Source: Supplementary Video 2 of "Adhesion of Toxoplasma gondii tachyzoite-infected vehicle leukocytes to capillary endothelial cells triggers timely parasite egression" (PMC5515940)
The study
The authors study how Toxoplasma gondii tachyzoites carried in blood leukocytes pass to solid organs. They follow infected leukocytes injected into mice, and culture infected leukocytes or purified monocytes with primary mouse lung endothelial cells.

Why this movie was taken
It is the time-lapse of the purified-monocyte experiment. Mouse monocytes (from GFP or C57BL/6 mice, stained with CellTracker Green CMFDA; which mouse was used here is not stated) are green in their cytoplasm. Tachyzoites of the PLK/RED strain express DsRed (red); red over green looks yellow. The monocytes were infected for about 24 h, remaining extracellular parasites were removed, and the cells were added to a monolayer of unlabelled lung endothelial cells. Single panel, fluorescence over a grey transmitted-light image. The dark specks and chains are not identified in the paper. The printed clock runs from 12.13 to 31.76 min; what its zero marks is not stated. Scale bar 50 µm.

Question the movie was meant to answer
What happens over time to infected monocytes, and to the tachyzoites they carry, when they are cultured with lung endothelial cells?

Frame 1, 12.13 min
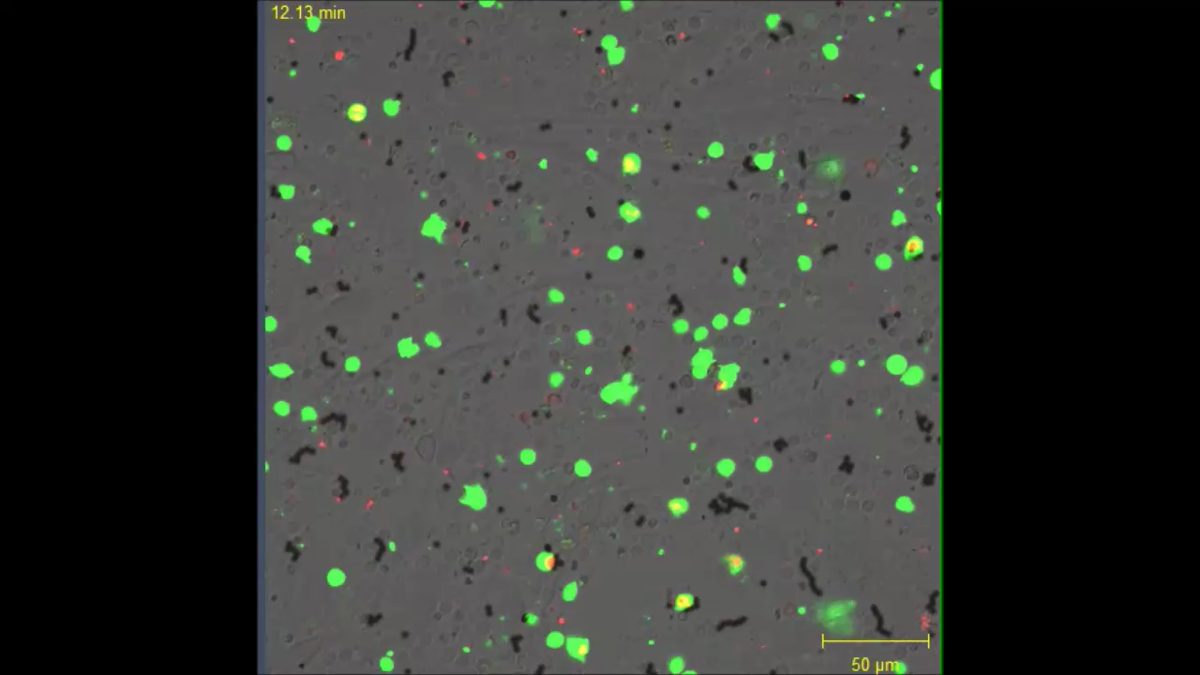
Monocytes carrying Toxoplasma have been placed on lung endothelium, the layer a blood-borne parasite must get past to reach lung tissue. Tachyzoites live and divide inside a parasitophorous vacuole, where the host cell feeds and shelters them. From other work, they leave by active, calcium-driven motility that ruptures the host, and can then invade a neighbour within a minute. A carried parasite could therefore cross inside a migrating monocyte, or exit at the vessel wall and infect the endothelium directly. This experiment can show whether the carriers stay intact or release their cargo.

For now most monocytes keep their cytoplasmic label, so their membranes are probably intact. Many are compact and round, about 8 µm across, while a few have ragged, lobed edges that suggest adhesion and ruffling. Roughly ten contain or touch DsRed signal; in several it fills a large part of the cell, as expected if tachyzoites have multiplied over 24 h, though single parasites cannot be counted. Small DsRed bodies away from any monocyte may be parasites already released, left over from washing, or debris. A few dim, blurred cells may be leaking dye, spreading or out of focus. The endothelial cells show only faint outlines. The dark chains could be beads from monocyte purification, but that is a guess.

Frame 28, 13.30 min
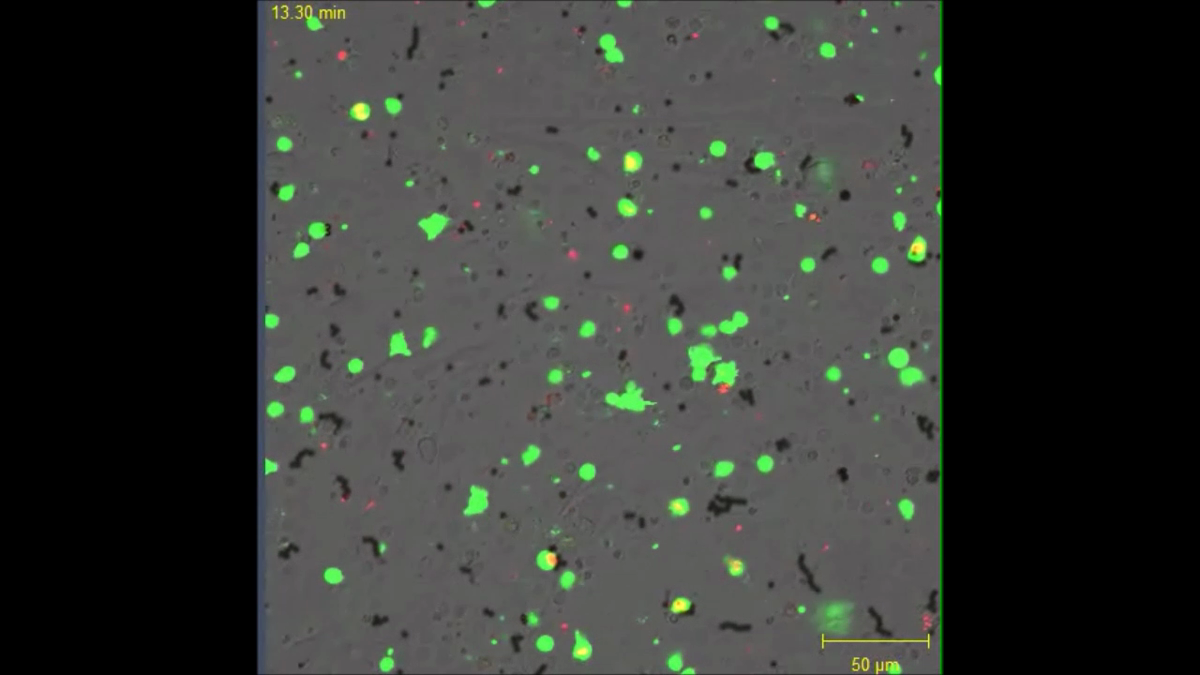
The monocytes are actively remodelling their edges, which confirms that the ragged cells are alive and motile. Within about a minute, several DsRed-negative cells push out and withdraw lobes and points. One narrows into a spindle and then broadens again, another becomes triangular, and a clustered group sends out thin projections while staying roughly in place. A previously round cell has also become elongated. Such fast turnover probably reflects actin-driven protrusion and myosin contraction as the cells probe the endothelium, though adhesion is not visible directly.

Infected monocytes mostly hold their shape, but one draws out into a teardrop with a pointed tip, so carrying parasites does not abolish shape change. Their DsRed stays with them and their cytoplasmic label persists, so I see no clear egress. Beside one lobed monocyte, the DsRed body now overlaps the cell less. The monocyte may have pulled back from a parasite lying against its surface, or the parasite may be leaving; the frames cannot separate these.

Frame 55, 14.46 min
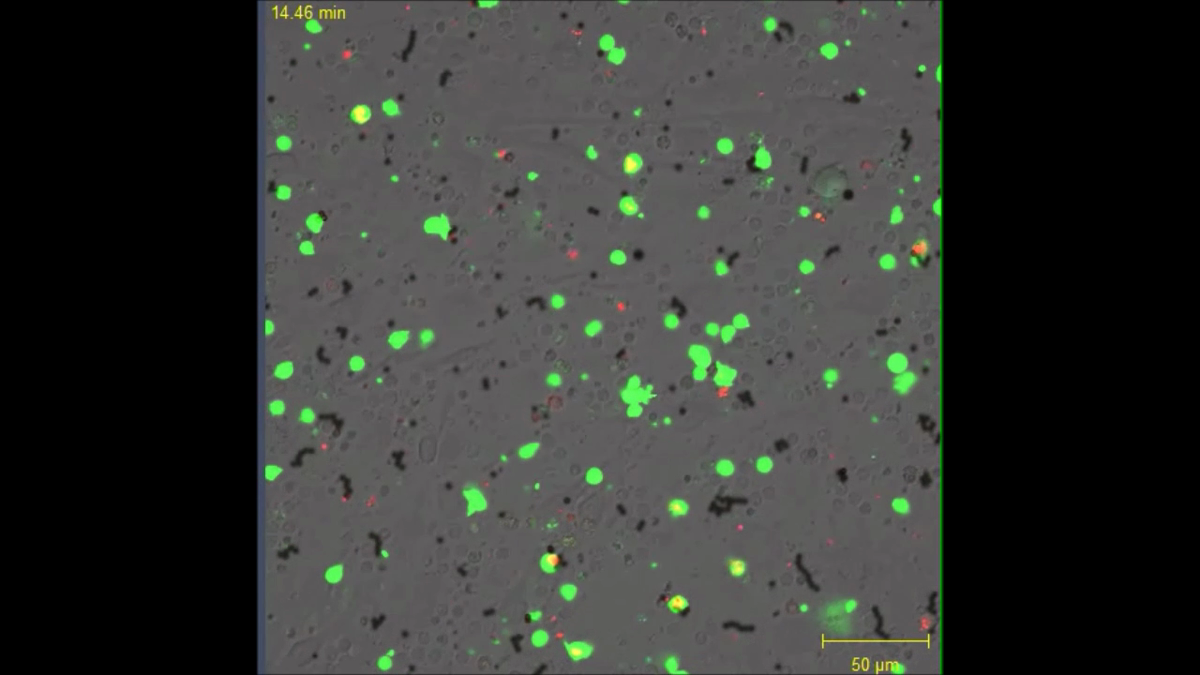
One infected monocyte has lost its barrier: its cytoplasmic label stays bright for most of the interval, then largely disappears within the last 15 s or so, while its DsRed parasites remain as a compact group beside a small remnant of labelled cytoplasm. A rupture of the plasma membrane would empty the soluble dye this fast, whereas gradual bleaching would not, and neighbouring monocytes keep their label. Parasite-driven egress is the likely cause, since tachyzoites lyse the host with secreted perforin-like protein and motility, but host death could look the same. No parasites have visibly dispersed yet.

Other carriers stay intact. The teardrop-shaped one broadens into a wedge with new points, its DsRed still inside. The DsRed body beside the lobed monocyte stays at its edge while the lobes turn over, which weakens the idea that it is leaving. One dim monocyte, without evident DsRed, loses its sharp form, and its label blurs within a round, pale outline about 15 µm wide. That is wider than the round monocytes, so the outline may be a separate unlabelled cell, with the monocyte lying above or beneath it and out of focus; a swollen, leaky monocyte is the alternative.

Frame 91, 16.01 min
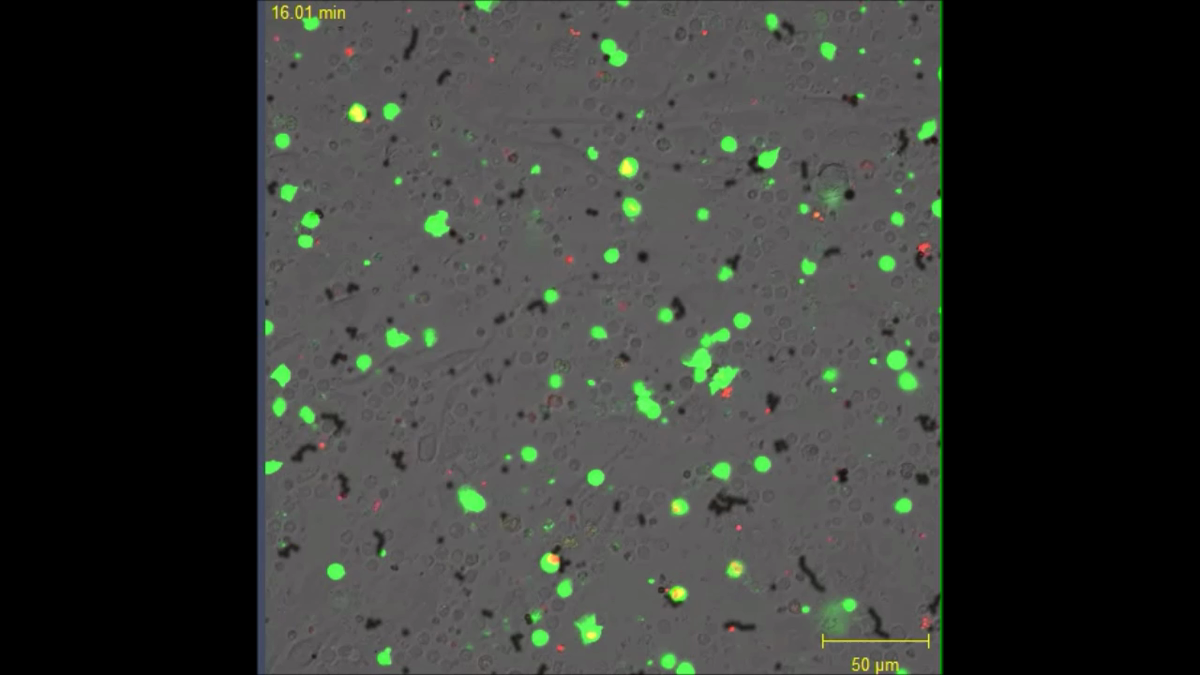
An infected monocyte is now crawling while carrying its parasites: the wedge-shaped carrier moves about 10 µm in a minute and a half as a round neighbour stays put. It ends with spiky protrusions around much of its edge, and its DsRed remains inside. Its actin machinery therefore still works despite the parasite load, so a mobile carrier remains a plausible route. Uninfected monocytes also remodel, so this single cell does not show that infection drives motility.

The ruptured monocyte loses its last visible cytoplasmic label within about 30 s, completing the leak. Its DsRed group stays compact, about 8 µm across, with no visible dispersal. Either the parasites are held in host remnants or an intact vacuole, or they are not motile, so rupture alone does not establish active egress.

The round, pale outline about 15 µm wide is a separate unlabelled cell rather than a bleb of the dim monocyte. The label slides to its lower edge and leaves it empty for about 20 s, from roughly 15.5 min, then spreads back into it, while the outline stays in place. The monocyte is therefore probably moving over or under that cell, in and out of focus. Other clear carriers keep their label and cargo.

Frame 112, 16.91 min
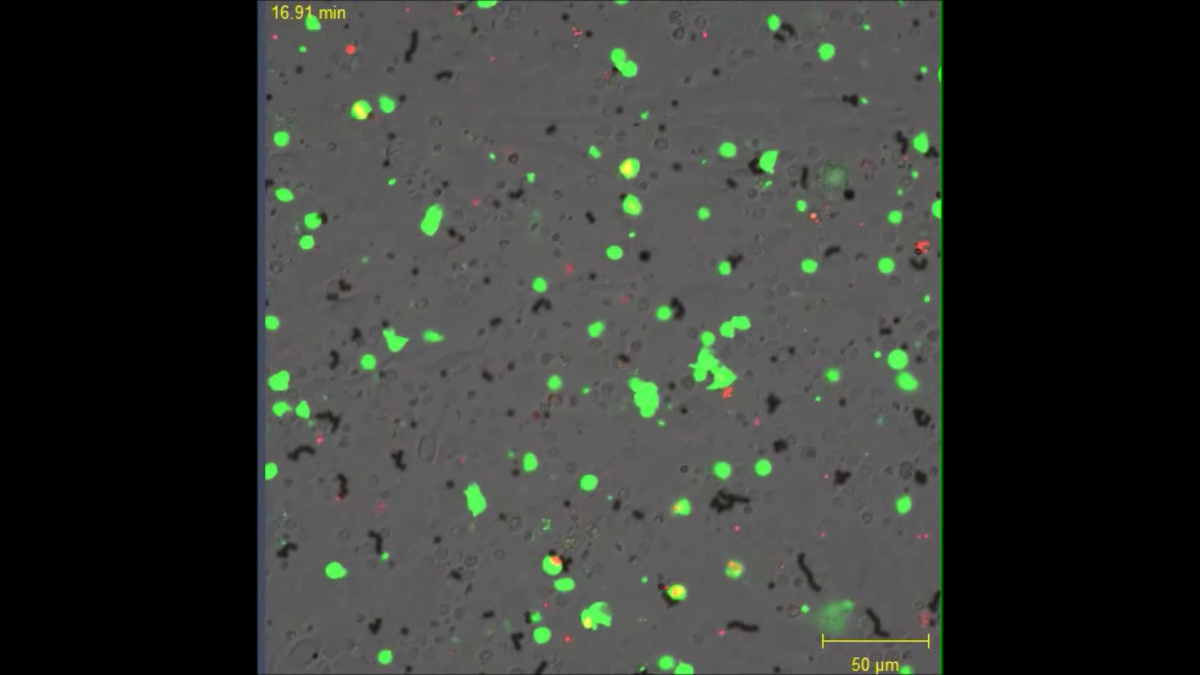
The mobile carrier is still crawling, and its parasites travel with it as passive cargo. The cell moves about 6 to 7 µm further in just under a minute and sends broad lobes ahead, while its DsRed shifts from within the spiky body to the rear margin and follows. Amoeboid leukocytes often keep bulky contents behind an actin-rich front, so this is probably polarised migration rather than egress.

Uninfected monocytes are just as active. One closely packed group fans out into many points within about 30 s, then draws back into an elongated mass, as probing or spreading cells would.

Beside the large, diffuse cell near the scale bar, a compact labelled body without evident DsRed dims early in the interval, leaving only diffuse signal. It had already dimmed and brightened again over the previous minute, so it is probably bobbing in and out of focus; a ruptured cell would not regain its dye. This does not count as a leak without parasites, so it does not weaken the parasite-driven reading of the earlier rupture. Most other carriers keep their label and cargo.

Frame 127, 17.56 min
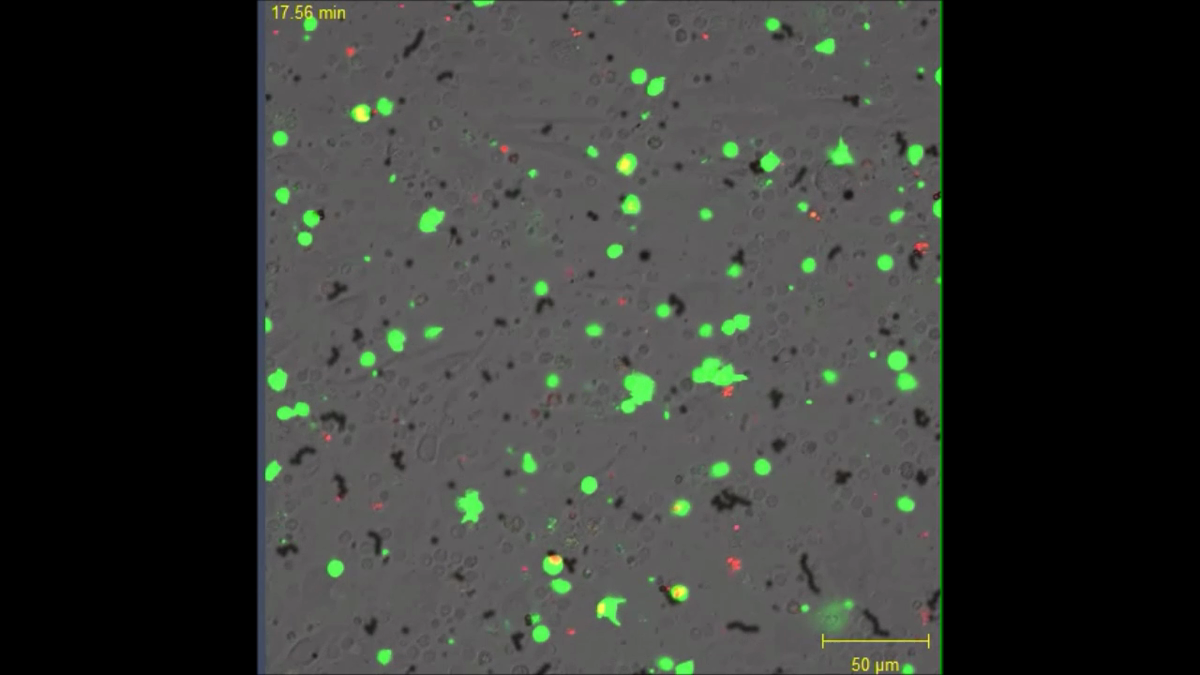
A second infected monocyte loses its cytoplasm while its parasites stay put, so rupture of carriers is not a one-off. Its label is already reduced at the start, shrinks to a patch beside the DsRed within about 15 s, and is gone by the end. The exposed DsRed is a lobed, rosette-like group, as a cluster of daughter tachyzoites would be, with no clear dispersal. Bleaching is unlikely because neighbouring carriers stay bright. Two such losses in infected cells make parasite-driven lysis more plausible, but host death is not excluded.

The mobile carrier remains intact, advancing roughly 7 µm and extending forked protrusions ahead while its DsRed trails, which supports polarised crawling.

The dim, DsRed-negative monocyte emerges from the large, round, unlabelled cell. Its label moves to that cell's upper edge, sharpens and becomes bright and spiky within about 25 s, while the round outline stays behind, intact and without label. The monocyte was therefore probably above or beneath its unlabelled neighbour and out of focus, and has crawled back into the focal plane. Depth is not resolved, so it cannot be called crossing of the endothelium. Dimness alone is weak evidence of rupture.

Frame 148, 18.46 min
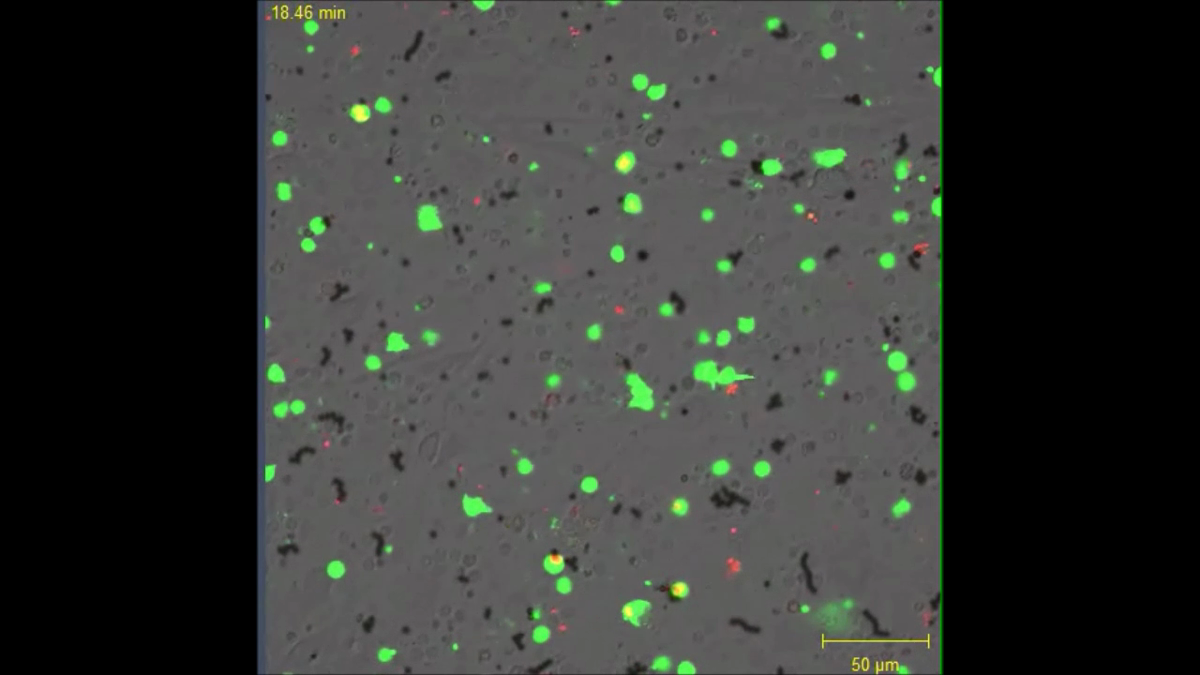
The crawling carrier is now moving faster and transports its parasites a full cell length, about 12 µm in 0.9 min against roughly 7 µm per step earlier. That pace is typical of amoeboid leukocytes. Its forked front resolves into a single pointed one, then broadens into lobes, while the DsRed cargo stays at the rear throughout. Protrusions probably compete until one dominates, with actomyosin contraction pulling the rear along. Nearby round carriers hardly move, so drift cannot explain this, and only some infected monocytes are migrating.

Uninfected monocytes also polarise: one star-shaped cell gathers its many points into a wedge, and another becomes elongated. Motility is therefore not specific to infection, though being infected clearly does not prevent it.

The exposed DsRed group left by a ruptured monocyte remains compact and in place, with no dispersal or visible invasion of the endothelium. The other clear carriers keep their label and cargo, so I see no convincing new rupture.

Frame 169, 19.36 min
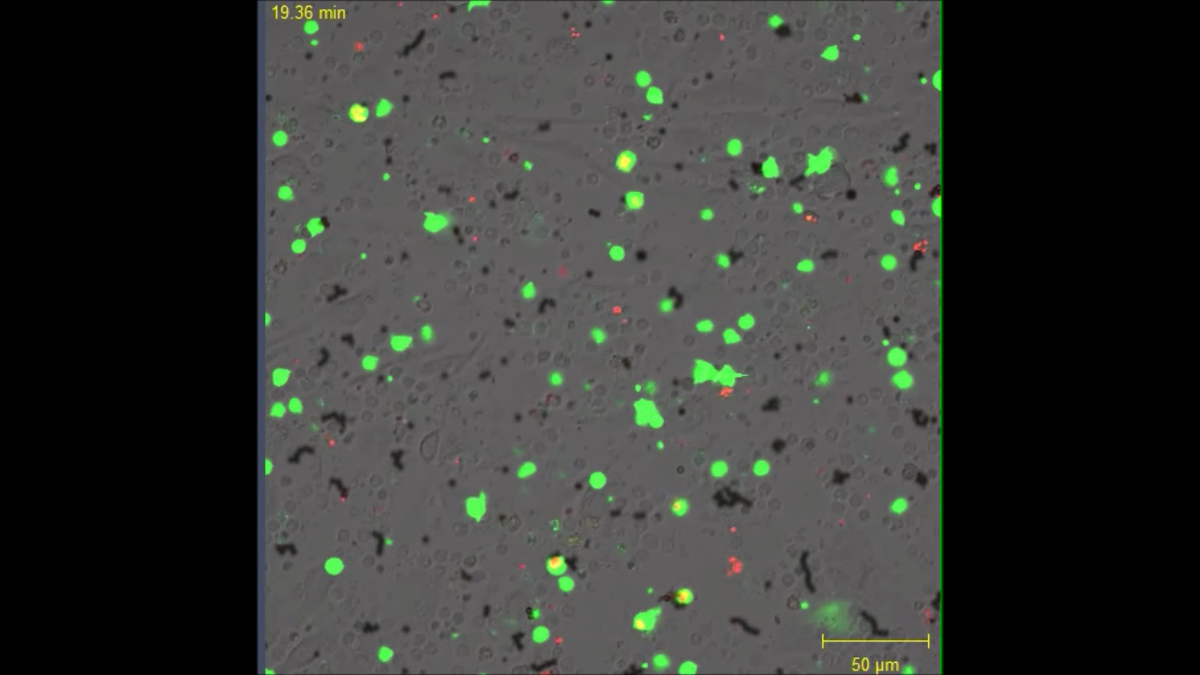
The crawling carrier keeps its parasites while it probably changes direction or loses traction. It shifts only about 7 µm in 0.9 min, clearly less than in its last step, and draws into a wedge whose long protrusion points up and away from the DsRed cargo. The body, however, drifts sideways and away from that protrusion, so extending a front does not guarantee net advance. The cargo stays at the pole opposite the protrusion, as expected if bulky vacuoles are excluded from the actin-rich front.

In the uninfected cluster, cells fan out into a spiky shape by mid-interval, then retract within seconds. A round labelled body separates from it and dims within about 10 s, leaving faint signal. With no DsRed in it, this could be defocus or another monocyte leaking without visible parasites.

The other clear carriers keep label and cargo. The exposed DsRed group is still compact and fixed after nearly two minutes. Its parasites have not glided away, but staying together does not tell whether they or the host opened the cell: freed parasites may simply remain beside an emptied host.

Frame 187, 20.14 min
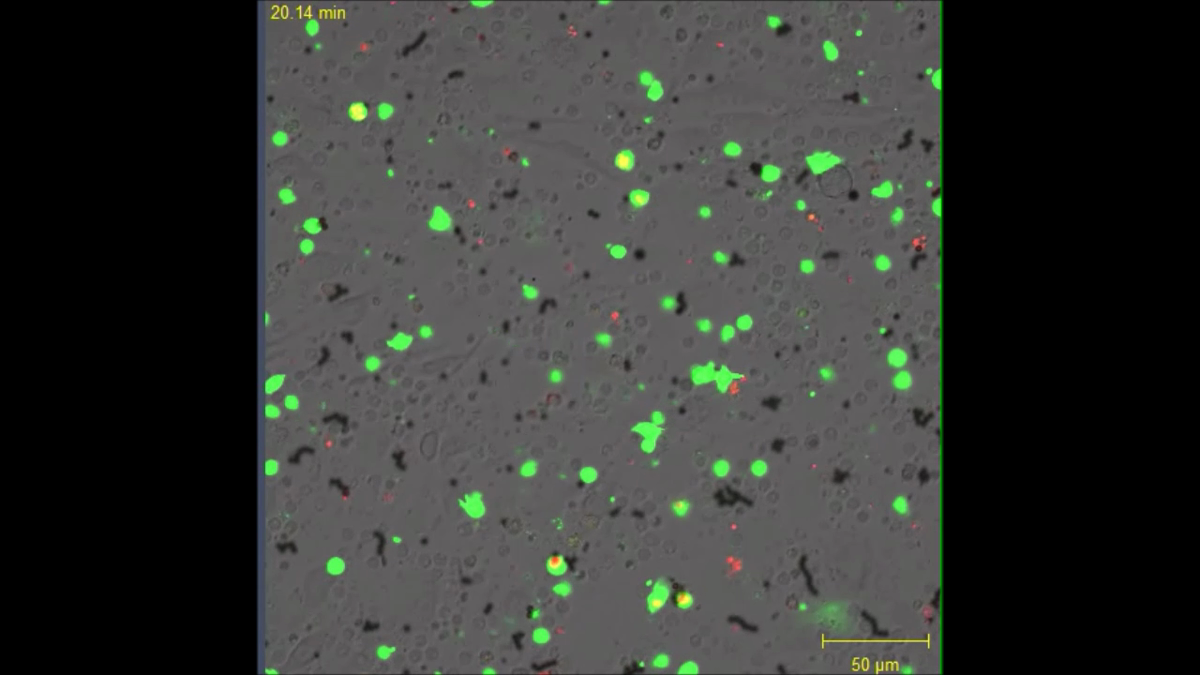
The crawling carrier is moving along its own protrusion again, so last interval's sideways shift was probably a turn rather than lost migration. Its body advances about 12 µm in 0.8 min, shortening the long protrusion into a more compact, lobed form, and the parasites follow at the rear. It stops almost against a stationary infected monocyte, with no visible transfer.

In another carrier, which keeps a bright body, the DsRed stops overlapping strongly with the cytoplasmic label from mid-interval onward. The vacuole may be pressing against a thinned rim of cytoplasm, or the focal plane may have shifted; there is no rupture.

DsRed beside the lobed monocyte slides about 5 µm along its edge. That is slow for gliding tachyzoites, so the monocyte may be dragging it.

A dim round body beside the uninfected cluster regains full label and touches it again. It is probably the one I thought might have leaked, so defocus fits better. The exposed DsRed group remains compact.

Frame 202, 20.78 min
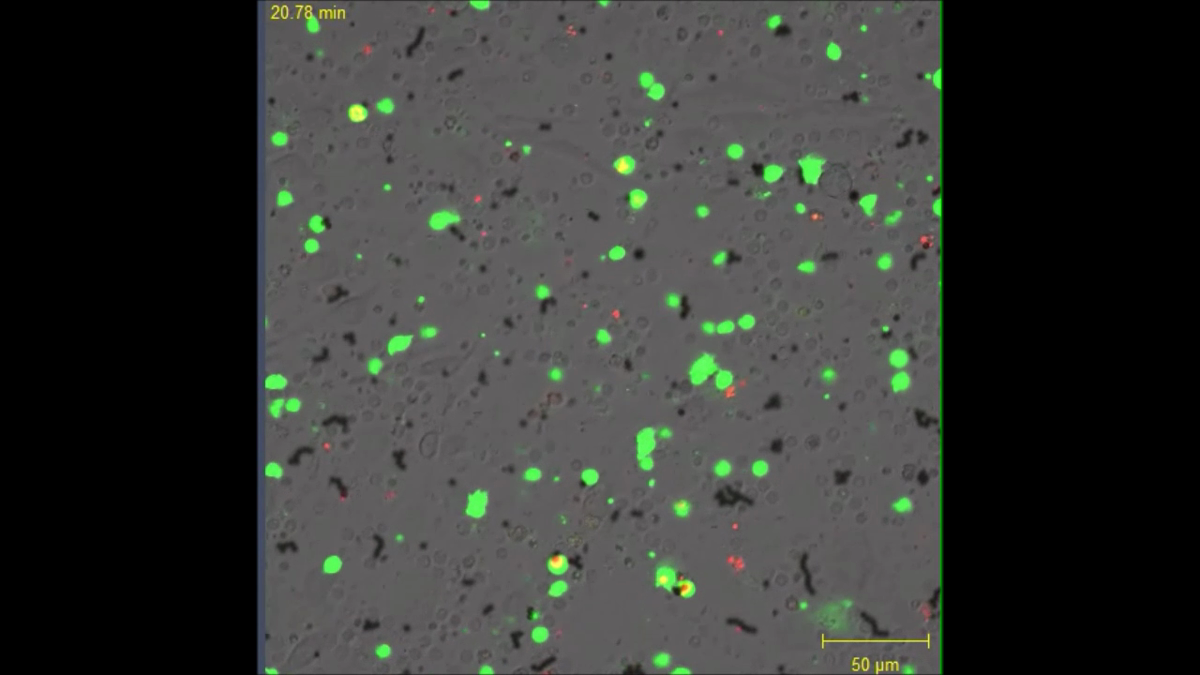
The crawling carrier has reached the stationary infected monocyte and stays intact through the encounter. Its body advances about 9 µm in 0.6 min, touching the neighbour partway through while broad and pointed, then becomes more compact, with its parasites near the middle rather than at the rear. That probably reflects weakening polarity. The neighbour shifts about 5 µm in the same direction while nearby carriers hardly move, so it may have been pulled along by adhesion or started moving itself. Each keeps its DsRed, so I see no transfer; the crawler's hazier upper edge could be thickness or focus, and its label persists.

In the carrier whose DsRed had separated from the cytoplasmic label, overlap partly returns, favouring a change in orientation or focus over egress.

The lobed monocyte withdraws its projections and rounds up, leaving the DsRed body beside it. This supports an external parasite or debris rather than cargo. The exposed DsRed group remains compact.

